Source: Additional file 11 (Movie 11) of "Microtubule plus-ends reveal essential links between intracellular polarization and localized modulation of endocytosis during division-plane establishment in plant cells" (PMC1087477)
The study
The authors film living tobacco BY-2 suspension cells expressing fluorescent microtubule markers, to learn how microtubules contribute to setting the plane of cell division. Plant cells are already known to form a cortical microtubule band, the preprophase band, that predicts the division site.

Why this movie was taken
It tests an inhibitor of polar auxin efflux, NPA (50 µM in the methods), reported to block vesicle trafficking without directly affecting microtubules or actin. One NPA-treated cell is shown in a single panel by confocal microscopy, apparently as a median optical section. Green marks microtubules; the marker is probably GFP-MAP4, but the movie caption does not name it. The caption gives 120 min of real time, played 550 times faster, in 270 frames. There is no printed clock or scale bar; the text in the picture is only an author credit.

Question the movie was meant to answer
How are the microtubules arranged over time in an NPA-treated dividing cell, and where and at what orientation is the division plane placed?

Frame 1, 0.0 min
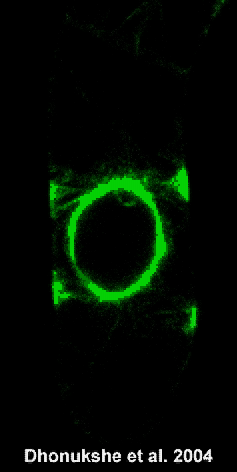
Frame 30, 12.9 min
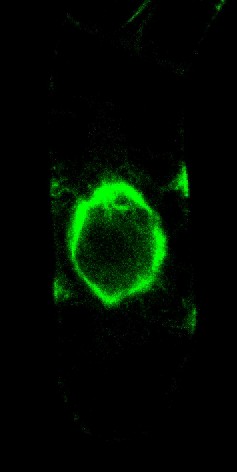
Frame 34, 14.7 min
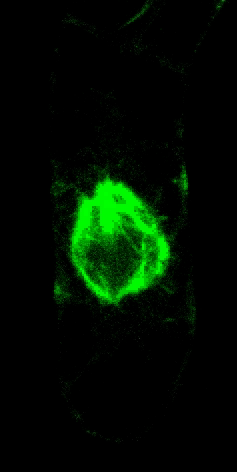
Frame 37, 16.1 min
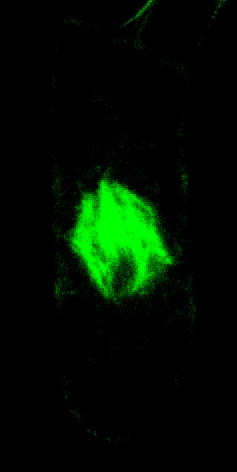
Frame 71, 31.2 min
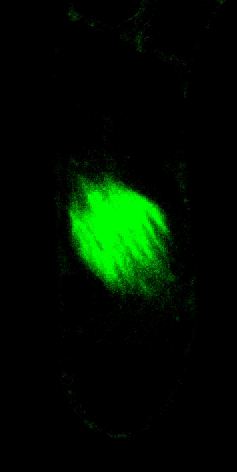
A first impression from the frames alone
The plate path joins one cluster from each pair diagonally: lower left to upper right. Seen: four cortical clusters at 0.0 min. The phragmoplast edges appear to reach the left wall at the lower cluster level (about 96.8 min) and the right wall at the upper cluster level (101.7-104.4 min). Known: a preprophase band normally marks one ring-shaped site. Inference: either two transverse bands each supplied half of a site, giving a hybrid division plane, or the used clusters belong to one oblique band of a crossed or helical pair. The hybrid case would mean that cortical site memory is read locally by each edge rather than as a whole ring. One section cannot separate these.

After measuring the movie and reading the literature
New wall joins halves of two predictive bands
In one drug-treated tobacco cell that made two microtubule bands instead of one, the new dividing wall ran diagonally with one end at each band, as the authors themselves reported.

What could not be tested comes first. There is one two-band cell, one optical section during cytokinesis, and no marker of the retained division site. Geometry can be judged; cause cannot.

A plant cell normally marks its future division site with one ring of cortical microtubules, the preprophase band. This NPA-treated cell shows four cortical clusters, two per wall, and its plate later ran from lower left to upper right.

That observation holds in 1 of 1 cell, for 2 of 2 docking ends. The clusters nearly vanish by frame 37; signal returns at the left wall at about 95-98 min and at the right at about 98-103 min, only at two of the four sites. The raw left end is about 18-24 px too high, but the cell drifts upward by about 14-18 px. With a 16 px correction the ends lie 2 and 8 px from the cluster centres (overlay). The line between the edges settles at 43-44 degrees, against 41 for the used diagonal.

The reader could not separate a hybrid plane from one oblique band. The paper can: Fig. 6G, a 3-D projection of this cell, shows two separate bands and none along the used diagonal. The hybrid geometry is supported, with the limits of a maximum projection.

Local site memory is only inferred. For it, the early phragmoplast was steeper, and its straight extension would have missed both sites, by 54-83 px on the left and 21-49 px on the right; the two edges then took different paths. Against it, a line perpendicular to the anaphase axis would already reach the walls within about 22 px of the used sites. Spindle tilt alone therefore predicts roughly the same ends. My reading of the authors' microtubule-number rule is clear on the right wall, but small and dependent on the measuring window on the left.

None of the main claim is new. The Results say that the inclined plate docked with either end at one of the places marked by two bands, and cite this movie; Fig. 6H, J and L mark the same sites. Fig. 5 and the text already propose cortical reference sites and tilt correction in normal cells. Maize work shows that a one-sided site mark orients only that side of the phragmoplast, 6 of 6 cells. A BY-2 paper on double bands is cited in a review but could not be opened.

No other opened movie has NPA or two bands, so repetition is untested. The finding is real, and its geometric reading was the point of the movie.

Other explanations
(1) Spindle geometry without site memory, about 40%: extending a line perpendicular to the anaphase axis (39-42 deg) through its centre gives wall contacts at y292-312 left and y184-203 right, 2-22 and 1-20 px from the used sites. This went against a need for memory. Against it: the phragmoplast did not keep that angle; its midline was about 53-65 deg in frames 168-201 and the edge line then fell to 43 deg. (2) One oblique band of a crossed or helical pair, about 10%: Fig. 6G argues against it. (3) Sites chosen by the number of microtubules linking them to the nucleus (authors): a strip beside each cluster ranks lower left 1553 over upper left 1285 and upper right 748 over lower right 18. The left margin is small, and a wider corridor reverses it, 30 against 68, probably because it takes in the nuclear rim. On the left this is therefore unsettled. (4) Shorter diagonal: used pair 164 px, other 187 px; not separable. (5) Drift or display artefact, about 3%: correcting drift improves the match. Rivals 1, 3 and 4 concern cause and can hold together with the hybrid geometry, so the figures do not add to 100.

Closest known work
Nearest: PMC1087477 (opened, source paper), same cell and same conclusion; nothing in the main claim is left as new. Next: PMC13615675 (passages opened), maize katanin mutants: with TANGLED1 on one side only, the phragmoplast went to that side and missed on the other in 6 of 6 cells, so local reading of a site is in print; it differs in having one incomplete ring, not two. PMC11234383 (passages opened): in maize dcd1, robust band microtubules predicted correctly oriented divisions; TANGLED1 can also be recruited to aberrant sites. PMC4410512 (passages opened) cites Yoneda et al. 2005, titled on double preprophase bands in BY-2; not found in the search, content unchecked. PMC3395808 (passages opened): nothing found on double bands.

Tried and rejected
Uncorrected overlay put the left end off its cluster; explained by about 16 px drift. Late registration of the lower half gave inconsistent shifts (10-25 px), so tip and cross-wall positions were preferred. The first midline fit failed at frames 164, 168, 200 and 204; a notch fit returned 40, 50 and 60 deg on synthetic plates and was used instead. Notch angles of the left edge alone are weak after about frame 215 (contrast -4 to -11) and the fit failed at frame 239 (84 deg), so they are not relied on; the right edge read about 52 deg, then 35-45 deg from frame 227. The left-edge path may be biased by the blob being cut off at the wall. Wide microtubule corridor set aside as contaminated by the nuclear rim. Nine searches gave no open paper other than the source whose title or opening reported a plate joining two bands.

